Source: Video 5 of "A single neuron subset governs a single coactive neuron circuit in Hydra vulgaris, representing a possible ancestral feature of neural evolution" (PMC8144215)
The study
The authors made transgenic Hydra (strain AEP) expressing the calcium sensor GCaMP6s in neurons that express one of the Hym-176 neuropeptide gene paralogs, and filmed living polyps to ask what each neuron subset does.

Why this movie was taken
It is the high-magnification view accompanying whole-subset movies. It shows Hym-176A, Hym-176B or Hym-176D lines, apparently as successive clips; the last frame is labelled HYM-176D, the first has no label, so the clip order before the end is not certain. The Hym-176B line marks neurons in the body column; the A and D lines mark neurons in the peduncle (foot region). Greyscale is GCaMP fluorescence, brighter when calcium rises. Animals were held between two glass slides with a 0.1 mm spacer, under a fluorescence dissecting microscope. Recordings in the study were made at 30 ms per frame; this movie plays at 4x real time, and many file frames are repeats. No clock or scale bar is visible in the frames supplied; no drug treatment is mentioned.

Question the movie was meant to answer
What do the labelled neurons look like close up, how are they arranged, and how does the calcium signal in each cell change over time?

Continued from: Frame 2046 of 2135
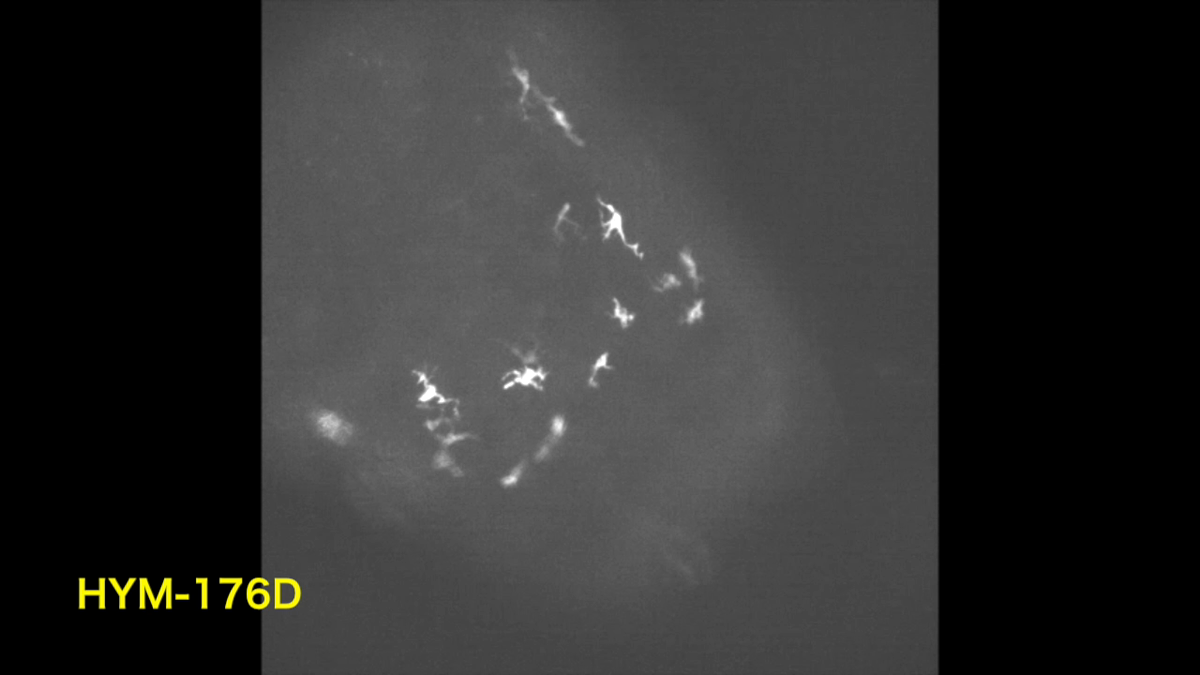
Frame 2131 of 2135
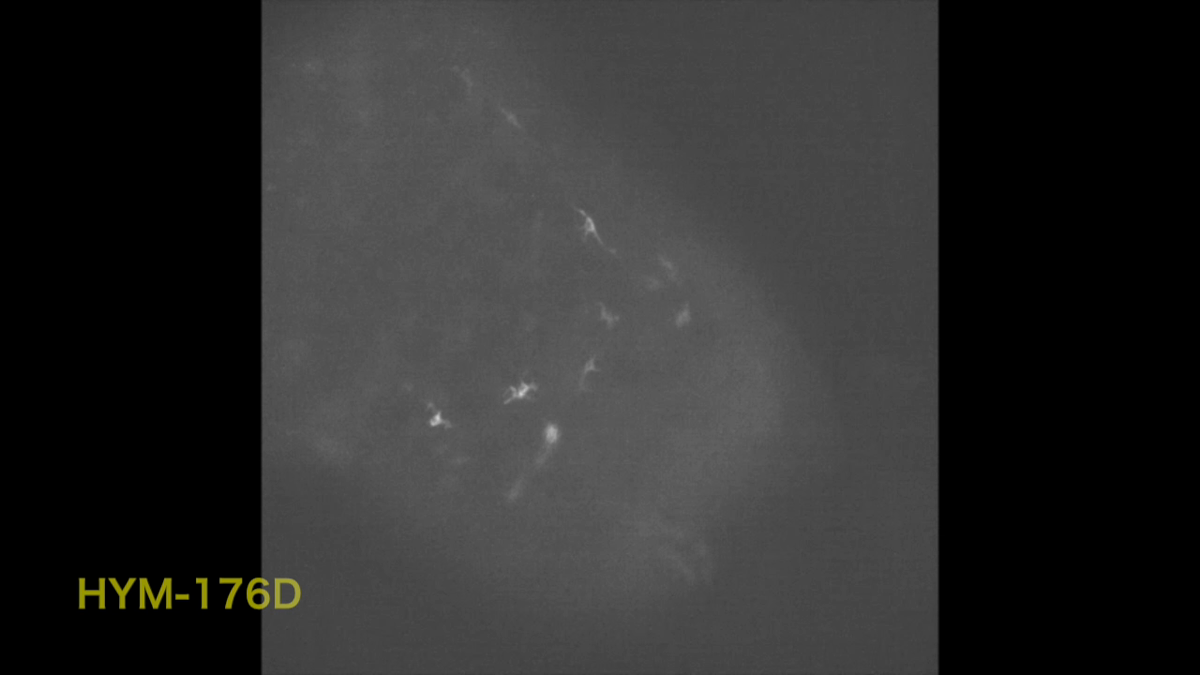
The Hym-176D neurons come off their last shared pulse and return toward rest, with no further rise before the clip ends. Calcium holds briefly, then falls steadily across the subset. The tall branched and central neurons dim while their outlines stay sharp, so this is mainly calcium clearance and sensor decay, not blur. Weaker cells, including the neuron beside the tall one, vanish first, and the brightest stay visible longest, probably because they began near saturation or hold more sensor.

The wall does not move uniformly. Neurons on the flank with the blurred margin cell close up by roughly a tenth, mostly early while calcium is high, which suits a little more shortening from the last pulse. On the opposite flank, the farthest chain drifts steadily from the tall neuron, widening that gap by about 15%. That flank is probably beginning to relax or bend, though turning of the wall could contribute. Most of the foot stays compact, again suggesting that tension outlasts neuronal firing.

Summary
Each Hym-176 neuron subset is a dispersed net in a contractile wall. Its cells rest at low calcium and then fire together. Activity comes as trains of sudden, shared pulses, each followed by slow decay, and the wall often shortens or the foot is pulled during them. Times are file frames.

In the Hym-176A foot net, a few cells at the basal boundary were active first; nearly the whole net fired by 53 and pulsed again repeatedly, with low calcium around 300 and new rises near 330 and 353. A second stretch of recording starts at about 501: the net was dark, fired as one by 509, and pulsed through 661 and beyond at lengthening intervals, with weak pulses still near 945 and 985. The foot was pulled toward the body during strong pulsing and moved away as pulses thinned out. Several large jumps are probably stage movements.

The Hym-176B column net pulsed in two recordings (1029 to 1277; 1317 to about 1765). In the second, pulses crowded together as the column shortened to roughly half, and it was still pulsing weakly near the end while the wall shortened further.

The Hym-176D peduncle neurons fired by 1801, 1966 and 2046, with another rise near 1997. Their 1966 rise preceded strong shortening by 2041, and they were dimming at 2131. Longitudinal ectodermal muscle probably produces the shortening. These neurons may drive it, but a shared input is not excluded.

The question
The movie answers form, arrangement and shared rhythm clearly. Hym-176A cells are angular or star-shaped and form a dense net ending at the presumed basal disc (1, 121). Hym-176B cells are widely spaced, joined by long, beaded neurites into a mesh that runs lengthwise at rest and loops when the column shortens (1317, 1566). Hym-176D cells are sparse and branched, in short chains or apparently isolated, and their neurites kink when the peduncle contracts (1801, 1886).

In all three subsets, nearly all cells in view rise and fall together, pulse after pulse (53, 741, 945; 1029, 1277, 1317; 1966, 2046). Pulses lie about 20 to 60 file frames apart; close spacing makes the signal climb in steps. Saturation, slow sensor decay, focus changes, edits and stage movement hide firing order within a pulse and spoil some single-cell traces. Brightness cannot be compared between clips.

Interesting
Boundary cells in the Hym-176A net brightened step by step before the first net-wide pulse (1 to 53). They could belong to a local initiation site. Confidence is low, because the other onset seen from rest (505 to 509) shows no such leader. Faster imaging of many bursts would show whether they lead, and ablating them would test whether they are needed.

Pulse spacing may set muscle tension. The Hym-176A foot is pulled anew with successive pulses (149, 185, 217) and drifts back when they space out (861, 905); the Hym-176B column re-lengthens in the same way (1177, 1217). Confidence is moderate, because a common input could time both. Pacing the subset optically at different rates would test it.

Hym-176D neurons fire together although many appear not to touch (1966, 2046). Unlabelled neurons or shared sensory input could couple them, or gap junctions, since peduncle neurons are known to be joined by innexin-2 (PMC3882753). I am confident of the synchrony, but not of the isolation, because faint neurites may be missed. Imaging this subset alongside all neurons, with innexin disruption, would separate these routes.

Hym-176D shortening recurs as neuronal calcium falls, without a new shared rise (1961). Lingering peptide, slow muscle relaxation or another circuit could explain this. Confidence is moderate, because tilt and sliding also change cell spacing. Imaging neuronal and muscle calcium together, with the peptide knocked down or the subset silenced, would test it.

